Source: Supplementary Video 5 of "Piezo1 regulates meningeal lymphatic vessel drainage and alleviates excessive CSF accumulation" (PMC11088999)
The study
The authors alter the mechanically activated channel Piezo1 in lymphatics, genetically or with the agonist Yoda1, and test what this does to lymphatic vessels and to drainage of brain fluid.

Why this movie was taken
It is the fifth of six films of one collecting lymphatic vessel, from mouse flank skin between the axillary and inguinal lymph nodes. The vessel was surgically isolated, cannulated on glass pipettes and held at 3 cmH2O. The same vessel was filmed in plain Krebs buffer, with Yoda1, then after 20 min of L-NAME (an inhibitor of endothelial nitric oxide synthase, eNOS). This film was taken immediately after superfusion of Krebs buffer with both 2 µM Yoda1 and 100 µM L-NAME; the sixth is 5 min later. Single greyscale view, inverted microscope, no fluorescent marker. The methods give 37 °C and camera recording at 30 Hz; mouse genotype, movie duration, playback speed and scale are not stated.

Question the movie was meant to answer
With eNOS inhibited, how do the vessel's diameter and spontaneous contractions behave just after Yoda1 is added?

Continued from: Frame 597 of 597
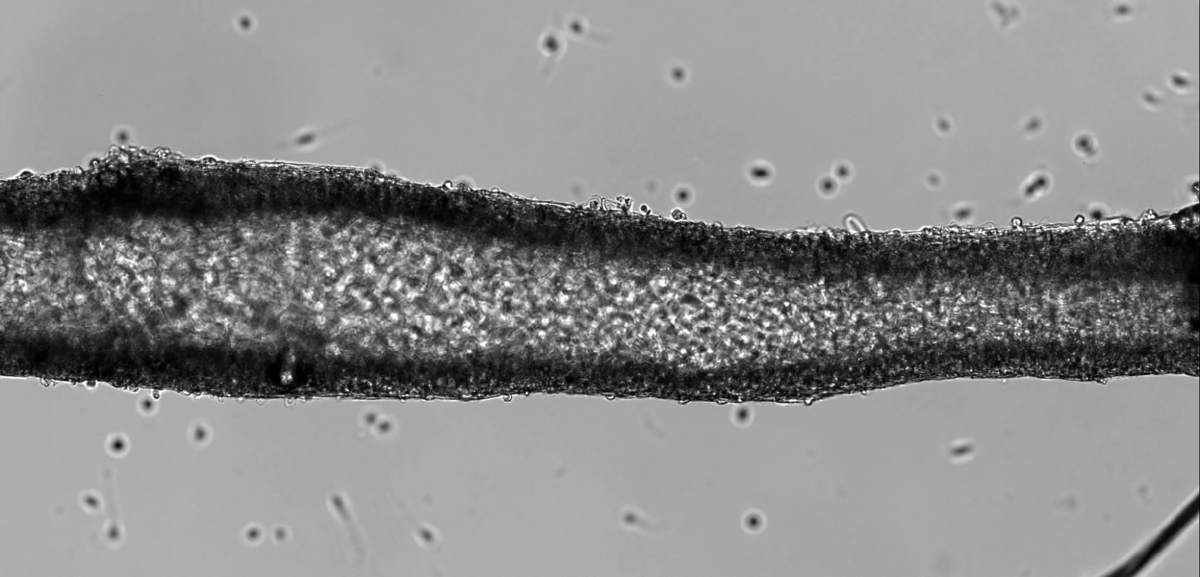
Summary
Lymphatic muscle rings this collecting vessel, and spontaneous excitation, probably passed through gap junctions, makes it squeeze in waves against a constant 3 cmH2O. Just after Yoda1 with eNOS blocked, it never stopped: 48 consecutive beats over 597 frames. Every beat began at or beyond the narrow end, crossed the middle and reached the wide end four to six frames later, so the wide end was often filling while the narrow end contracted, as in frame 597. The lumen narrowed only partly; the outer wall pulled in by 7–9%.

The cycle lasted about 10–11 frames at first, lengthened from roughly frame 70 to 13–14 by frame 100, stayed there until about frame 450, then shortened to 10–11 by frame 500. The wall returned to within about 2% of the same full width throughout, so neither lasting dilation nor constriction developed. Playback speed is unstated; if this film lasts about 2 min like the Krebs film, the rate ran between about 22 and 28 beats a minute.

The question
With eNOS inhibited, the vessel kept its filled diameter and strong, regular contractions just after Yoda1. Compared with L-NAME alone, its filled outer diameter was about 1% smaller to 1% larger, and the number of beats was the same (48 against 47–49 per film). The five-minute film is almost identical, which makes a merely delayed response unlikely.

Yoda1 alone did the opposite in this vessel: against plain Krebs the filled outer diameter rose by about 2–8%, most at the narrow end, and beats fell from 45 to 12–13 per film, with long pauses. That effect was already under way in the film taken right after Yoda1, so slow drug arrival is a weaker explanation here.

The movie answers its own question clearly, and with its companions it supports a Yoda1 effect that needs nitric oxide. It remains one vessel, given Yoda1 twice in a fixed order, and neither NO nor endothelial Ca2+ was measured. Loss of response on the second exposure would look similar; a repeat of Yoda1 without L-NAME would test it.

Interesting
First, the pacemaker slows by about a fifth and then recovers. Plain Krebs shows a drift of similar size and pace, and so does the five-minute film, so Yoda1 is probably not the cause. Slow temperature cycling of the bath is a guess; lymphatic beating is sensitive to small temperature changes (PMC7763507). Logging bath temperature would test it. I am confident of the change per frame, less so of its cause.

Second, slower beats have larger excursions, mainly because the wall refills more fully before the next beat and only slightly because it squeezes further. Interval and filled width rise together at every site compared, and in Krebs too, so diastole is probably cut short at the faster rate. Fuller stretch or Ca2+ store reloading could add to the extra squeeze. Pacing at set intervals with Ca2+ imaging would test it.

Third, the wave always keeps one direction and takes over a third of a cycle to cross. In other work such waves are nearly synchronous along the vessel (PMC12425481), so conduction looks slow here, perhaps because each beat follows closely on the last. The same order in Krebs and L-NAME points to a dominant pacemaker at or beyond the narrow end. Lymph may slosh between the ends. Leaflet-like lines at the wide end, clearer when Yoda1 alone dilates the vessel, are probably a valve; its orientation would tell whether the waves run with or against lymph flow. Muscle Ca2+ imaging, local pacing and tracer beads would help.

